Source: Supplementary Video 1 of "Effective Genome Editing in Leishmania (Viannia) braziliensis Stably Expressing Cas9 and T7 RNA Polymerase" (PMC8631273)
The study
The authors make an L. braziliensis M2903 line that carries integrated Cas9 and T7 RNA polymerase, and use it to delete, tag and put back PF16, a gene encoding a protein of the central apparatus of the flagellar axoneme.

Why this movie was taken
To compare living promastigotes of three lines side by side. Left, C1: parental Lb C9/T7. Middle, C2: Lb C9/T7 ΔPF16, with PF16 replaced by a blasticidin resistance cassette. Right, C3: the complemented line, the knockout with PF16 fused to mNeonGreen returned to its original locus. Cells were in PBS-glucose and left to settle for about 20 min. The view is greyscale transmitted light; no fluorescence is shown, so the tag is not visible. The printed clock runs from 0.00 to 212.84 s, although the text says each line was imaged for 30 s. Scale bar 5 µm in the caption, but 10 µm in the matching figure legend.

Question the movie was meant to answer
How do the cells and their flagella behave over time in each line, and do the three lines differ?

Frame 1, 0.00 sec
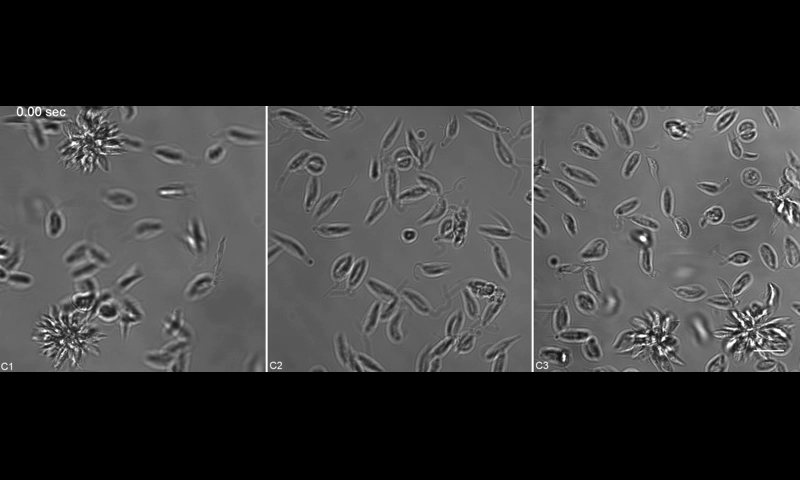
Each promastigote, the insect-stage form of Leishmania, is a spindle-shaped cell normally driven by one flagellum from its anterior end. Inside runs a 9+2 axoneme: dyneins slide the nine outer doublets against each other, while the central pair, acting through the radial spokes, helps coordinate that sliding into waves. In related Leishmania, tip-to-base waves pull the cell forward flagellum-first, and base-to-tip strokes turn it. PF16 belongs to the central apparatus, and in other flagellates its loss destabilises the central pair and cripples beating. The experiment asks whether deletion does so here, and whether restoring tagged PF16 reverses it.

A single frame cannot show beating, but the lines are already arranged differently. Parental and complemented cells include large rosettes, with bodies radiating outward and flagella probably gathered at the centre. Knockout cells lie mostly singly or in small irregular clumps, although flagella still project from many, so PF16 is not needed to build one. Several parental and complemented cells are blurred, consistent with bodies moving or suspended above the focal plane, whereas nearly all knockout cells lie sharp and flat, as settled, poorly swimming cells would. Rosettes may require active flagella to bring cells together, but that is a guess; culture density or stage could also contribute.

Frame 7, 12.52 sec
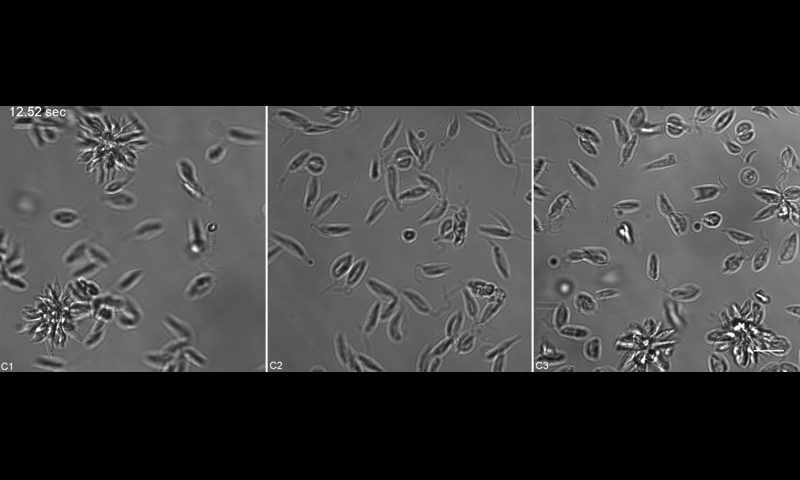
The parental and complemented promastigotes are generating active force that moves whole cells, while PF16-null bodies stay in place even though some of their flagella change shape. In the parental line the two large rosettes shift and turn in different directions, and single cells reorient or leave, so bulk flow cannot explain it; flagella beating within each rosette probably pull unevenly and drag the cluster around. Complemented cells also swing and change neighbours, a small group beside one rosette has disappeared from its place, and the rosettes' outer bodies rearrange, although some cells hardly travel.

Most knockout bodies shift by no more than a few percent of their length between new images. Their flagella are not frozen: one rising from the chain of cells in the middle swings from lying sideways to standing nearly straight, and a single cell's flagellum bends more tightly at its base. Dyneins may still bend the axoneme, while a destabilised central pair probably cannot organise that bending into propulsive waves; passive flexing is possible too. L. mexicana lacking PF16 is likewise essentially paralysed, without sustained directional motility (PMC6615630). Adhesion to the glass could help hold bodies still. Frames this far apart cannot resolve a beat. Recovery with tagged PF16 supports its loss as the cause.

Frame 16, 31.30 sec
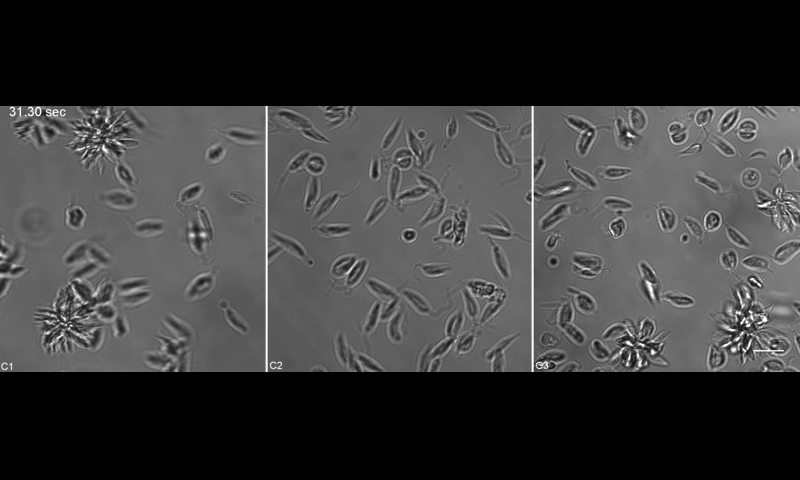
Active flagella in the parental and complemented lines now turn cells more than they carry them away, while most PF16-null bodies again keep their places. Complemented cells keep reorienting between the rosettes: one swings its flagellum from one side of the body to the other, its neighbour later turns through a wide angle, and a third pivots with its flagellar end nearly in place. That pivot suggests a flagellum held to the glass or another cell, so beating becomes torque rather than travel; asymmetric turning strokes could do the same. The large rosette farther from the scale bar also creeps sideways by about half a cell length.

In the parental line one cell tips up to lie end-on, and slender cells enter the field. One rosette rocks back and forth while the other creeps sideways, as expected if opposing flagellar pulls mostly cancel.

Knockout flagella still bend: one near the field's edge folds from trailing almost straight to pointing sharply sideways, and the one in the middle chain takes on new curls, yet the cells that carry them stay put. One cell beside the clump at the edge changes its angle. Bending without organised thrust, perhaps helped by adhesion, therefore explains the stillness better than an absence of flagellar movement.

The clock conflicts with the stated recording time, so no speeds follow.

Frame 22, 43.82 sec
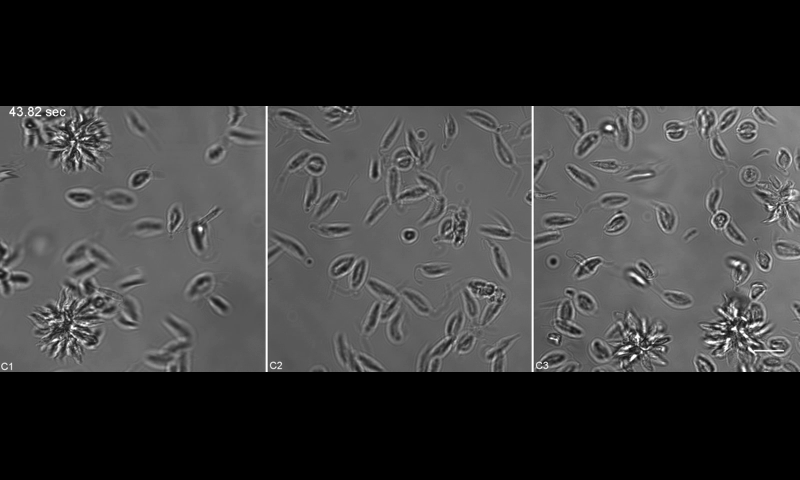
The complemented promastigotes are now working against attachments, turning flagellar force into rearrangement. In the rosette nearest the scale bar, bodies that were tilted at mixed angles fan outward and then draw into a more even starburst, while the cluster shifts only slightly. The rosette may be rolling as its outer cells re-aim, with flagella held near the centre. Just outside it, one cell swings and tips up, yet its flagellum keeps pointing to the rosette margin, probably tethered there. Nearby, a pair rotates while a third cell's long flagellum remains stretched toward it, another sign that flagella can act as links as well as motors.

In the parental line, the upper rosette moves sideways by about one cell length, loose cells around the lower one thin out, and several single cells turn or relocate.

PF16-null bodies keep their places with one exception: in a side-by-side pair, one body turns by almost 20 degrees, a gap opens between the two, and its flagellum swings with it. Residual bending of its flagellum may have pushed it, though drift cannot be excluded. Elsewhere the edge flagellum swings back from its sideways fold. Contact between knockout cells thus gives at most a small local turn, not the exchange of neighbours seen in the motile lines.

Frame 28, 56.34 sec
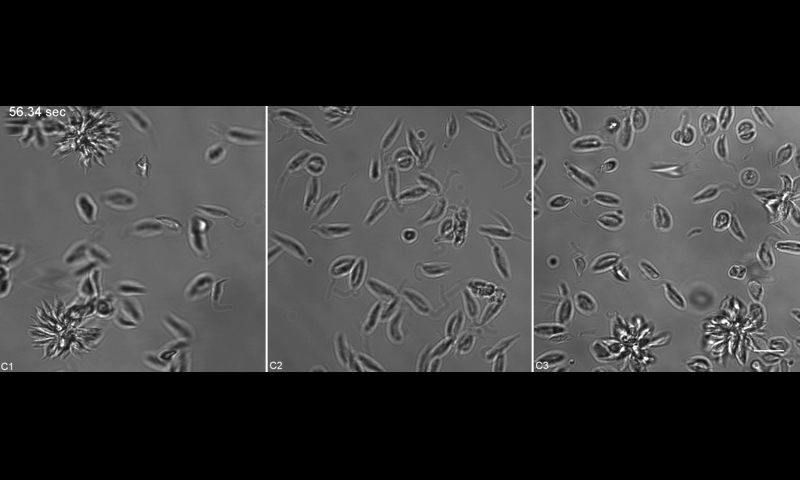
The complemented promastigotes make and break contacts, so the flagellar links suggested last time look temporary. The upper cell of a three-cell chain leaves its end-on neighbour, and a cell that may be the same one appears beside the chain, lying crosswise with its flagellum toward the small rosette. The pair near the long flagellum separates, and the cell bearing that flagellum turns steeply. The cell that seemed tethered to a rosette margin can no longer be followed with certainty there. The small rosette itself opens into broader, splayed bodies, as if rolling or re-aiming its cells. A tiny rod nearby turns but barely travels, arguing against bulk flow.

In the parental line, one cell of a side-by-side pair rotates from flat to steep. The upper rosette swings back sideways by most of a cell length and then partly returns, while the lower one hardly shifts, so the two are pulled independently.

PF16-null bodies hold their positions, but their flagella do not hold their curves: the edge flagellum becomes wavy and then folds sharply to one side, and the middle one bends its tip across its shaft. New images arrive only about every six seconds of clock time, so individual beats remain unresolved, but sustained propulsion or turning would show and does not.

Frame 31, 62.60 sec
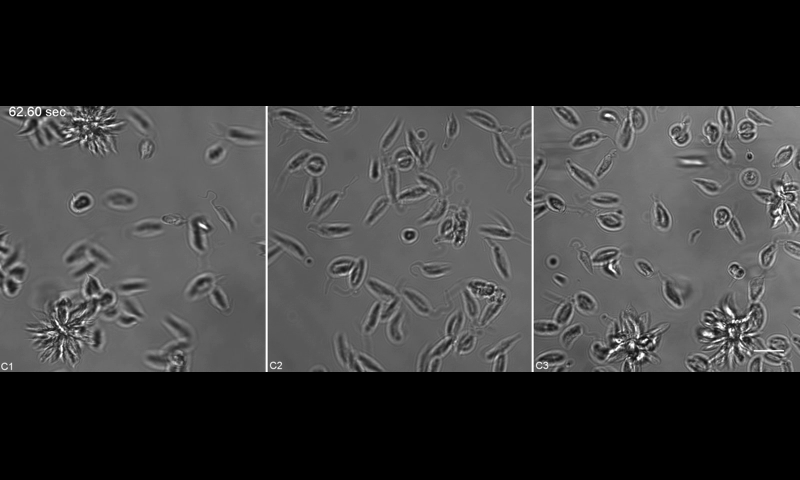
The complemented promastigotes again turn flagellar force into pivoting. Beside the small rosette, one cell swings its rear from one side to the other while its flagellar end stays nearly in place, and its flagellum still reaches toward the same end-on neighbour. A second cell, whose flagellum points to that spot, tilts its body and appears foreshortened. This strengthens the idea of anchored flagella, although attachment itself is not visible. The small rosette gathers its splayed bodies into a tighter cluster, so its opening was reversible, probably through rolling or shifting pulls. Other cells away from the small rosette turn or newly appear.

In the parental line, one single cell tips end-on. Another body steepens, and its flagellum now projects from the opposite side, unless cells were exchanged between images; the upper rosette also shifts and re-aims its bodies.

PF16-null bodies show only a further slight tilt in the side-by-side pair. Their flagella move more than that: the one folded sideways near the field's edge swings back to trail behind its cell's anterior end, and the middle one changes its bend. The body at the base of each stays put, so the flagella can flex but do not deliver effective thrust.

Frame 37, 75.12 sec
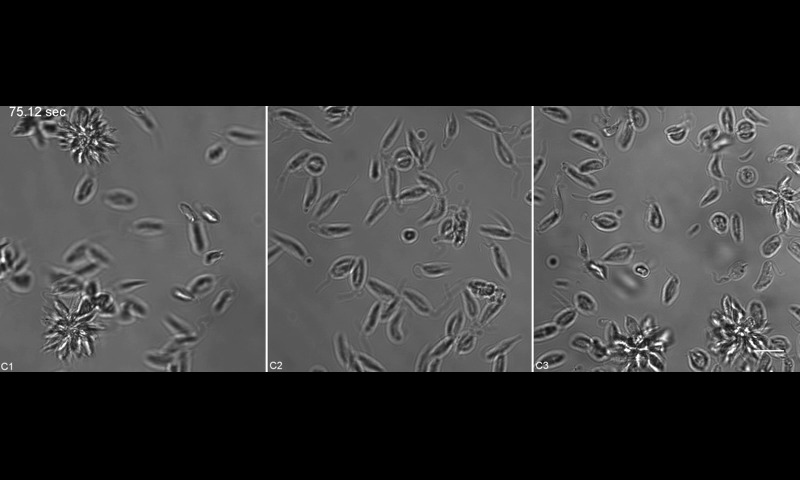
The complemented promastigotes break old contacts and re-aim, and one now shows a flagellum with several bends along it. Above the rosette nearest the scale bar, an end-on cell with a short, straight-looking flagellum first swings it around, then lies flat with that bent flagellum in view. Bends alone do not prove a propagating wave, because knockout flagella can also carry more than one; the change of the whole cell's pose is the better sign of restored force. The cell whose flagellum reached toward an end-on neighbour pulls upright, its flagellum hooking back, then turns further as the two separate, so that link was temporary. The small rosette splays open again into a star, repeating its earlier reversal.

In the parental line, an end-on cell tilts over to show its length. Both rosettes shift the same way and then back while many single cells hold place; flagellar pulling could do this, but gentle flow acting on suspended clusters cannot be excluded here.

PF16-null bodies remain in place, with the pair still held apart. The flagellum of its turned cell swings outward through a wide angle and no longer crosses its partner's, and the middle flagellum keeps redrawing its S-shaped curve. This flagellar movement carries neither cell away.

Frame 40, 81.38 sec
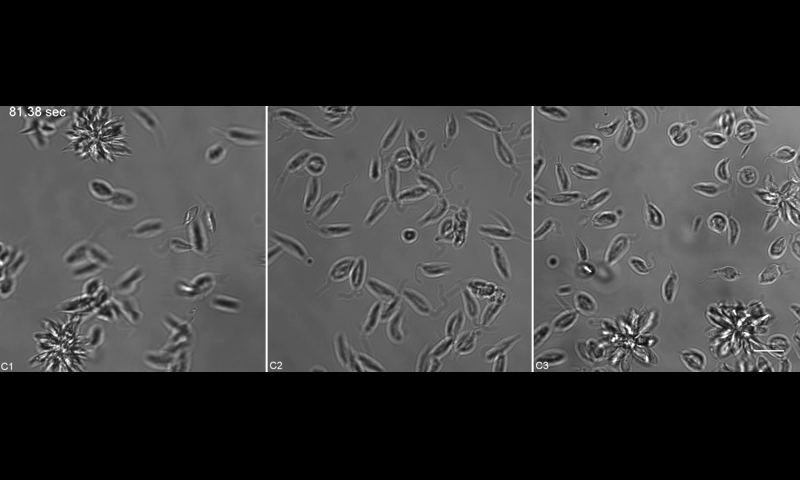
The complemented promastigotes keep reshaping their flagella and turning without travelling far. Above the rosette nearest the scale bar, the cell whose flagellum carried several bends now holds it straighter, with only shallow bends, and its body has swung level almost in place. A changing bend pattern together with a turning body fits active beating, although beat direction and frequency remain unresolved. An end-on cell near the middle of the field tips flat and reveals a hooked flagellum. The rosette itself re-aims its bodies into a denser cluster, and the separate-looking cell at its margin is no longer distinct, perhaps drawn in or hidden by rolling.

In the parental line, one single cell turns and comes up against its neighbour. The upper rosette shifts sideways while the lower one moves down and the other way; these opposing displacements weaken the uniform-flow explanation I left open last time and favour local flagellar pulling.

PF16-null bodies again keep their positions. The flagellum of the middle chain tightens the bend near its base, and a cell lying on its side opens a looped flagellum, so bending goes on there too, but without the body turning that accompanies it in the complemented cells.

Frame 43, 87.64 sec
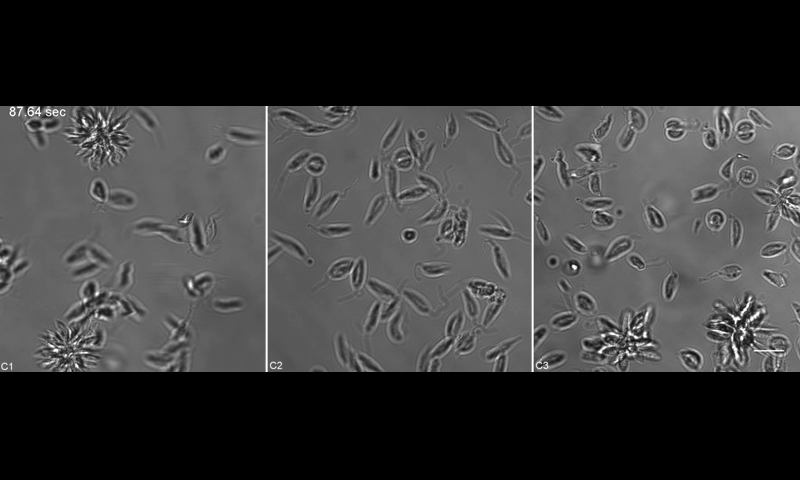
The complemented promastigotes keep re-forming contacts through active flagella. Between the two large rosettes and the small one, the cell with the hooked flagellum now extends it nearly straight toward the anterior end of a neighbour, whose body barely moves. Unhooking fits active bending, and the new reach suggests how links may begin, though attachment is not visible. The cell above the scale-bar rosette keeps its place, but its flagellum looks thick and beaded; overlapping bends or movement during exposure could explain this. Two cells beside it turn, and the rosette re-aims its bodies into a new fan. Farther off, several cells now cross and touch in a loose cluster.

In the parental line, one cell of a pair swings upright and another body bridges to a small group. The lower rosette shifts sideways by about a third of a cell length while the upper one barely moves, so uniform flow is not needed to explain it, and it would not explain the pivoting.

PF16-null bodies hold their places while flagella keep flexing: the middle one relaxes its tight basal bend into an S, and the looped one on the cell lying on its side draws out narrow. Neither change moves the cell or a neighbour.

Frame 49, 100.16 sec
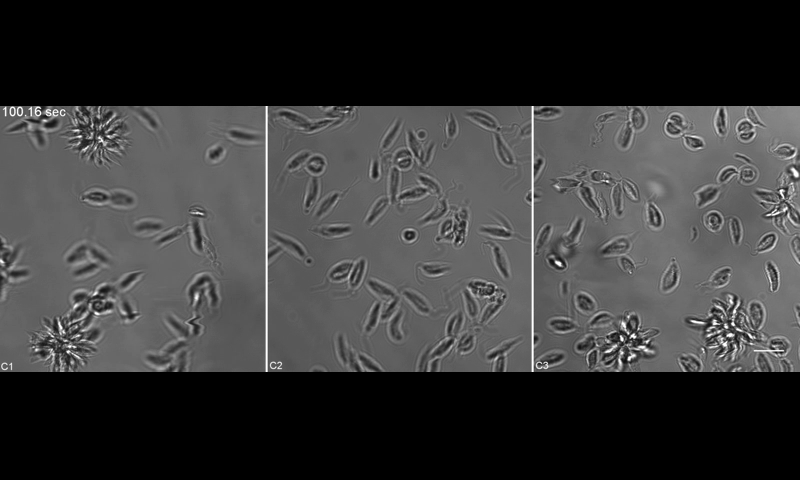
The complemented promastigotes show their most direct sign of beating so far. Between the large rosettes and the small one, the flagellum that reached toward a neighbour first smears into several faint strands, as movement during exposure would produce, then reappears short and hooked as its body swings beside another cell. That reach therefore left no lasting link. Above the scale-bar rosette, another cell's flagellum foreshortens to a stub, then extends again as two strands. These could be two flagella before division or one captured twice while moving. Close by, a slender cell's outline turns finely toothed and the rosette's arms turn wavy. The loose cluster separates, then gathers into a fan with bodies converging at one end, perhaps an early rosette-like contact.

In the parental line, a steep cell tips flat beside its neighbour, and a zigzag outline appears lower down. If images are built line by line, rapid shaking of a body would create such kinks and teeth.

PF16-null flagella show no comparable smearing here, but they are not still: the one in the middle chain shortens and draws into a compact, sharply bent hook. Bodies stay in place, so its bending remains ineffective.

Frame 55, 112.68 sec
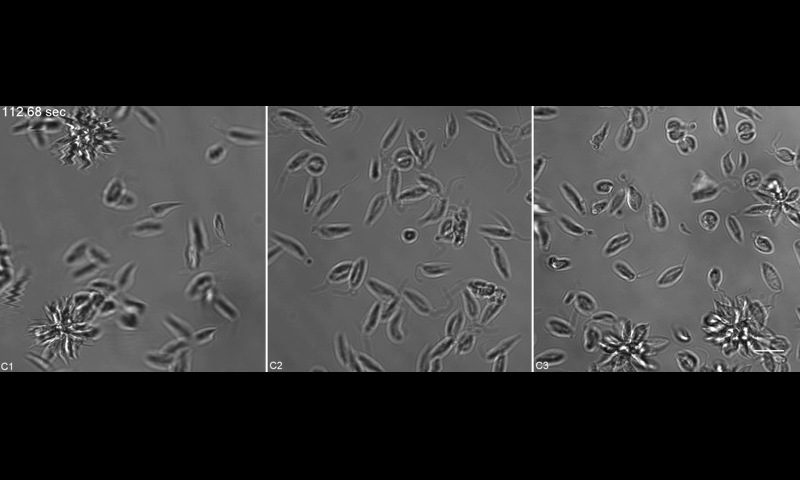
The complemented promastigotes undo the contact they had just made: the fan of converging bodies breaks up by the next new image, then some of its cells tip steeply while staying near one another. It was therefore a passing encounter, not the start of a lasting rosette as I suggested. In the open area below, a foreshortened cell with a curled flagellum swings flat and extends it as two straight strands, which then look shorter. That fits a flagellum captured twice while beating, though a dividing cell with two flagella remains possible.

In the parental line, a side-by-side pair turns steep and slender cells shift position. The upper rosette and the cluster at the field's edge now have jagged outlines, while single cells nearby stay smooth. If images are built line by line, these clusters are probably shaking quickly under uneven flagellar pulls; vibration of the whole stage should have distorted every cell.

PF16-null bodies hold their positions, with only a slight rocking of the side-by-side pair. The middle flagellum unfolds from its hook, reaches out almost sideways and then arcs upward again, so it still sweeps a wide angle, but no body shows the jagged outline of a shaking cluster.

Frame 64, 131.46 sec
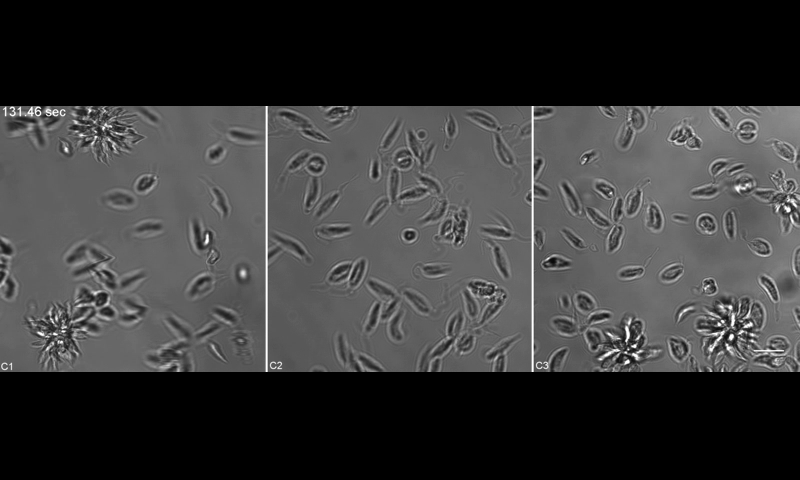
The complemented promastigotes continue to make brief flagellar contacts and release them. Below the small rosette, one compact cell's hooked flagellum straightens until its tip reaches a neighbour's end, then curls back as its own body lengthens into view; the neighbour hardly moves, so any link was brief or weak. Above the scale-bar rosette, a cell whose flagellum pointed to the margin swings it outward in a bent curve, then turns nearly end-on. A broad cell beside it now looks narrow with its flagellum straight, probably having rolled onto its edge, unless cells were exchanged. Farther off, a flagellum seen as two parallel strands is single in the next new image, favouring double capture during beating over a second flagellum in that cell.

In the parental line, a close pair separates and the upper rosette creeps sideways. Its jagged outline smooths, so the fast shaking I inferred was intermittent.

PF16-null bodies stay put, but the flagellum of the middle chain now looks kinked, the same kind of distortion as the parental clusters showed. It is therefore probably trembling fast during the exposure, while bodies beside it stay smooth. Residual dynein-driven bending would explain this; it gives no reaching, release or turning of the cell.

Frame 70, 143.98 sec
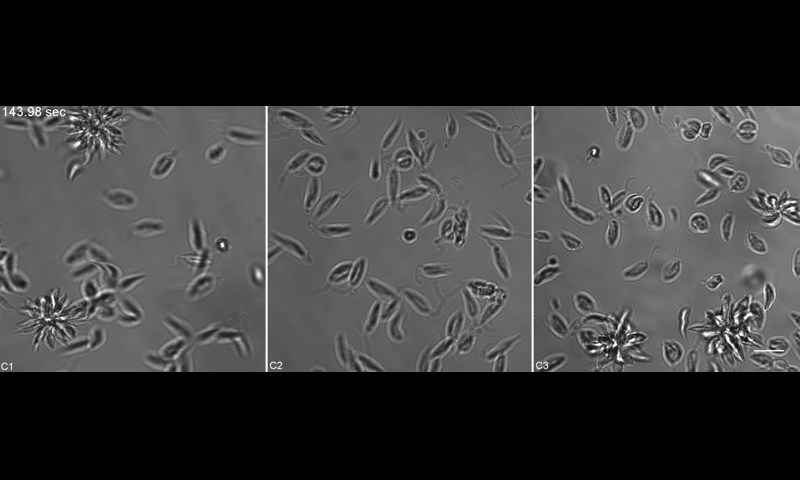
The complemented promastigotes are still probing their neighbours with active flagella, and one cell now moves up to a rosette. Above the scale-bar rosette, a cell whose flagellum pointed toward the margin tilts, then reappears narrower with that end at the cluster's edge. This flagellum-first approach is what active recruitment into rosettes would look like, though attachment is not visible and it may not last. The compact cell that reached for a neighbour straightens its flagellum toward it again, then turns steeply away. The small rosette opens into a star.

In the parental line, the cell that separated from its partner travels on flagellum-first by about one cell length, without coming nearer to the upper rosette, while nearby cells keep their places; this looks like swimming rather than flow. Another cell now lies elongated against that rosette's margin. Both rosettes shift one way and then back together, so weak flow may add to flagellar pulling there.

PF16-null bodies hold their positions, and no cell approaches or leaves a neighbour. The middle flagellum foreshortens to a stub and then reappears kinked, and the edge flagellum folds sideways, so bending continues without becoming travel.

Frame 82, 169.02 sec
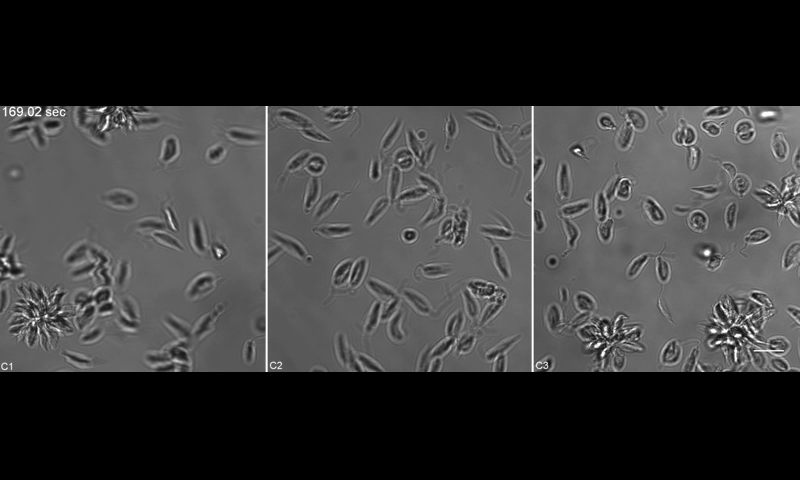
The complemented promastigotes again make and release contacts, and one now forms a tail-to-flagellum link. A slender cell beside the scale-bar rosette moves away flagellum-first, and its flagellum then reaches the rear of an oval cell. The contact lasts through two successive new images while the slender body swings slightly, so it may be a real tether, perhaps sticky or simply a chance alignment. Another cell above that rosette points its flagellum down toward the rosette, then lies flat with it out to one side and ends with it on the other, as a beating or asymmetrically stroking flagellum would do. The cell that came to the rosette's edge seems to stay, which modestly supports recruitment, though identities are uncertain there. A small-rosette arm briefly kinks, so fast shaking occurs in this line too.

In the parental line, the upper rosette moves mostly out of view while the lower one shifts about half a cell length the opposite way, favouring local pulling over uniform flow. Two cells gather beside a single one.

PF16-null bodies stay in place, and the side-by-side pair that had opened lies close together again. The middle flagellum shows its clearest zigzag, probably fast trembling, and the edge flagellum unfolds, yet neither cell is displaced.

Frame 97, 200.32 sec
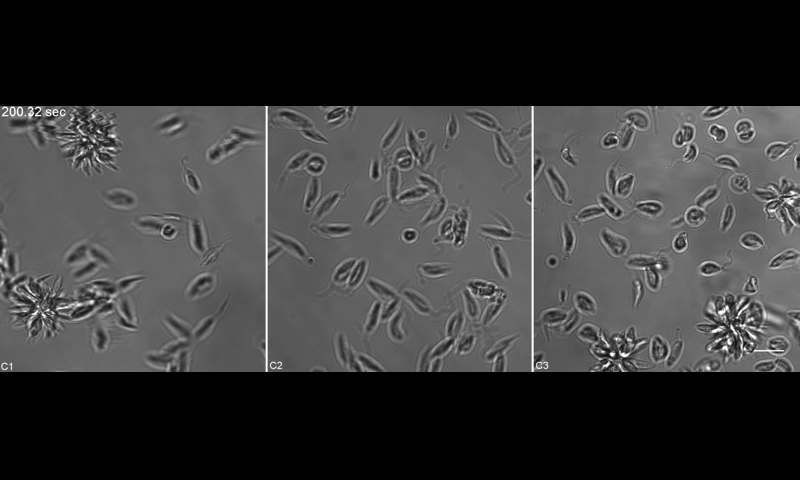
The parental and complemented promastigotes are turning flagellar force into travel as well as pivoting. In the parental line, a compact, foreshortened cell advances two to three cell lengths past nearly stationary neighbours, its flagellum leading where it can be seen, until it lies beside a small group; this is better explained by swimming than by flow. The upper rosette comes fully back into view at the end, while the lower one rocks sideways and back, again favouring local pulling.

In the complemented line, the slender cell's flagellum comes free of the oval cell and kinks. Its body then draws up to the oval cell's rear before separating again, so the tether I considered was at most temporary. A nearby cell pivots through a wide angle, and another's doubled flagellum becomes single and hooked, as expected of repeated capture during beating. A blurred cell comes into focus, by swimming or sinking. The cell along the scale-bar rosette's margin peels away, so the recruitment I favoured was probably brief, if this is the same cell.

PF16-null bodies neither travel nor change contacts. The middle flagellum is kinked in two successive new images and then smoothly curved, so its trembling, like that of the motile lines, comes and goes, but it does no visible work.

